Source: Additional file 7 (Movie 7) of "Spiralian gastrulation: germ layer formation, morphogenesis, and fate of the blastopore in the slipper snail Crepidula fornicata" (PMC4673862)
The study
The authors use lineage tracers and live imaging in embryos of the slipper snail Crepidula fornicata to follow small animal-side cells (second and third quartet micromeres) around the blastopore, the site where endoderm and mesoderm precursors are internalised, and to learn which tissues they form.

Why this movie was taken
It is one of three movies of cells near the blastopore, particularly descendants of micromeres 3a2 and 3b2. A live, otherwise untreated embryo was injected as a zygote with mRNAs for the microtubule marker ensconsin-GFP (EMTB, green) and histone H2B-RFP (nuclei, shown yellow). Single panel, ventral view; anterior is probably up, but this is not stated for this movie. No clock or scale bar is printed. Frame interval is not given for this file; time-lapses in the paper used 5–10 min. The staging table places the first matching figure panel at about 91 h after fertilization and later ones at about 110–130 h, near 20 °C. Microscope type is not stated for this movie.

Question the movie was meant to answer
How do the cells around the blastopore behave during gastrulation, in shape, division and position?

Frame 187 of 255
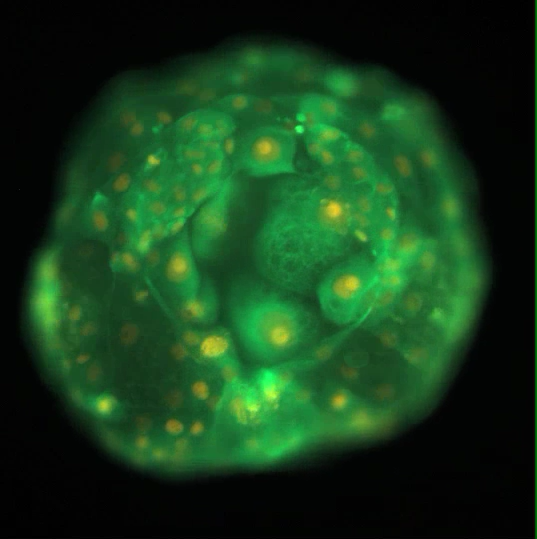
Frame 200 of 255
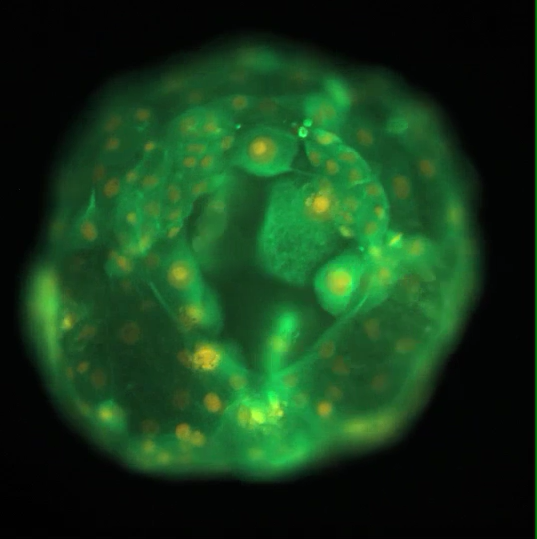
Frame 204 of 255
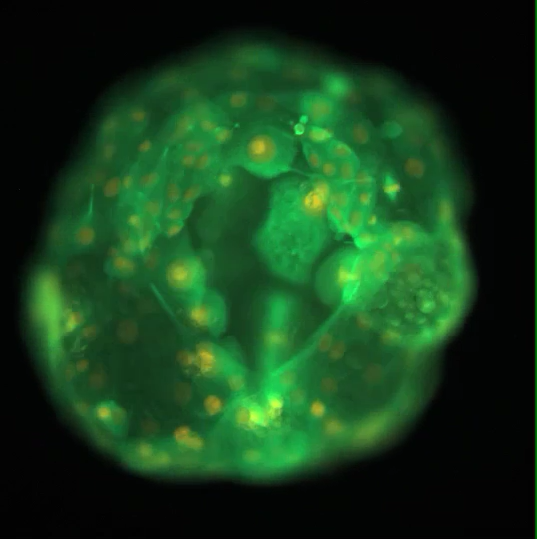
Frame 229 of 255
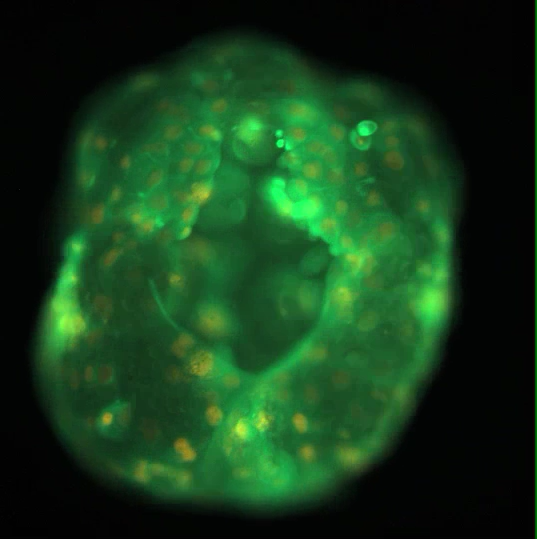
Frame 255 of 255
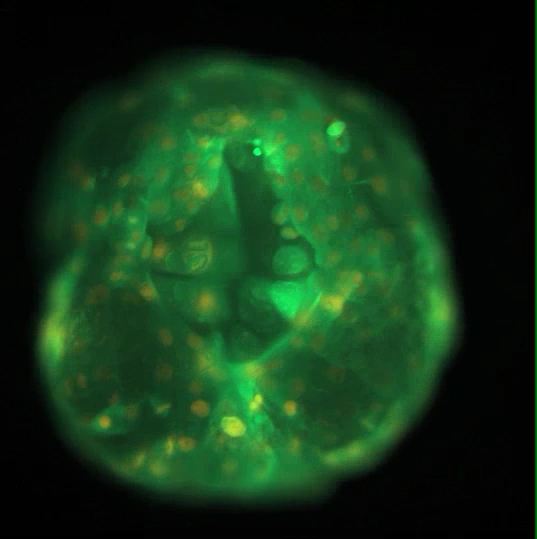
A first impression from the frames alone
A thin ensconsin-rich strand runs from a yolky cell corner across the lip patch and later leaves a knobbed remnant. Frames: the top yolky cell is rounded at 175 but has a pointed corner by 182. At 196–211 a fine straight line continues from its tapered side across several lip cells. At 218–225 the line ends in a small swelling on the flank. By 233–255 only a short knobbed piece remains, at about the same place among the outer nuclei. The notes do not mention it. Inference: it could be a long protrusion or tether linking an endodermal precursor to the sheet, a persistent intercellular bridge, or a process of a separate cell crossing this region. A tether could carry tension or signals during closure. The connection to the yolky cell could be a chance overlap in projection.

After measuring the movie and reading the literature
Two fixed-ended threads, not a yolk-cell tether
In one slipper-snail embryo, a fine line that seemed to tie a yolky cell to the surface sheet is more likely two separate structures, and the outer one ends in a knob that stays nearly still for hours while all 20 tracked nearby nuclei slide past it; what holds the knob is unknown.

What cannot be tested comes first: the movie holds no depth information, the parent cell of the outer thread is not labelled, and there is one embryo. The cause of what follows is therefore inferred.

The first reader saw a fine line run from a yolky cell across the right lip of the closing blastopore and later leave a knobbed remnant. The line and remnant are real; the tether is poorly supported.

Enlarged frames and ridge images show two segments. A is a short process from the pointed corner of the top yolky cell, from about frame 186. B lies within and beyond the patch of small lip cells and slopes the other way. At 196-200 a clear gap separates them; at 216-218 they overlap sideways but sit about 6-11 px apart. Against this, they nearly touch at 206 and 214, and ridge contrast is often no better than ordinary cell borders. When the yolky cell rounds to divide, A is lost from view and B remains.

The unexpected feature is B's outer end. From 216 to 255, over three hours if frames are 5 min apart as Fig. 9 implies, the knob stays within about 7 px in 14 of 14 sampled frames, with a slight late drift. In 216-243, 20 of 20 tracked nuclei around it move at least 27 px. B's inner part travels with the lip. The thread is last seen at about 228 and the knob remains. A flank cell divides beside the knob at 203-216, but its midbody leaves with the daughters.

A search for static features also returned a spot on the opposite flank, where a bright cell apex is drawn into a cone, then a knobbed thread, and the knob then stays in place. This case is weaker: its 9 tracked nuclei move by a median of 15 px and as little as 6.9. Ten other static peaks were not followed.

The simplest reading is that cell tips stuck to something immobile and were drawn out as tissue moved. Embryos were held under a coverslip, so glass is the leading candidate. Attachment to a stationary deeper layer is not excluded. Sister-cell bridges, known in zebrafish gastrulae, fit less well because the knob follows no tracked nucleus.

Other movies, looked at by eye (0 of 4), are not a fair test. The strand is not mentioned in the searched text or marked in Fig. 9; the TIFF copy, Figure S9, was not opened. Interest is low: a known kind of structure, probably encouraged by mounting, and a caution against reading projected lines as tethers.

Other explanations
1. Process of a migrating or mesenchymal cell (ectomesoderm, nerve-like) held by a stationary deeper layer, about 22%. For: other EMTB-bright cells with processes are present; the paper reports filopodia on ectomesoderm after it is covered. Against: the tip is inert for over 3 h and no tracked cell body stays with it. Not separable without depth.
2. Persistent intercellular bridge or midbody thread, about 12%. For: streaks persist after lip divisions at 162-174; long bridges occur in zebrafish. Against: the flank division's midbody (203-216) leaves with its daughters while the knob stays; the streak near (385,185) is visible beside B as a separate object. Sister identity was not traced.
3. Tether from yolky cell to flank, about 5%. For: A and B nearly touch at 206 and 214. Against: gap at 196-200, offset at 216-218, B outlives A.
4. Ordinary fold or cell border, about 4%. For: weak ridge contrast in many frames. Against: fixed, detached knob.
5. Camera or display artefact, about 2%. Against: absent in frames 1-180 (medians -1.4 and 0.0).

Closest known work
Nearest opened paper: PMC3102083 (passages read): zebrafish gastrula bridges between sister cells, averaging 215 micrometres and lasting hours. Same: long-lived thin threads during gastrulation. Different: both ends are on cells and alpha-tubulin was only proximal; here the knob follows no tracked nucleus.
PMC4673862 (source, passages read): filopodial processes in this species, but posterior (3c2/3d2) or on dispersed ectomesoderm; no fixed outer knob in the passages read.
Not opened: PMC9106588 (abstract opening), retraction fibres at mitotic rounding in adhering cells; PMC8034978 (abstract opening), persistent cytokinetic bridges torn in zebrafish epithelium after Rab25 loss.
Left as new: only that two such threads with nearly immobile ends can be seen in this movie, one on each flank; likely a mounting effect.

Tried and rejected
Continuous strand from yolky cell to flank: judged unlikely from gap, offset and different lifetimes, though A and B nearly touch at 206 and 214. Knob as midbody of the flank division: rejected, the midbody leaves with its daughters. B as the midbody streak of the lip division at 162-174: rejected, both visible together. Permanent camera mark: rejected. Ridge tracing of the long left streak failed. Automatic strand length varied from 8 to 62 px, so no stretch rate is claimed. Micrometres are not given because the Fig. 9u scale bar seems to imply a smaller embryo than other panels (by eye). Not done: depth, static-feature search in other movies, Movie 9, Figure S9 TIFF.

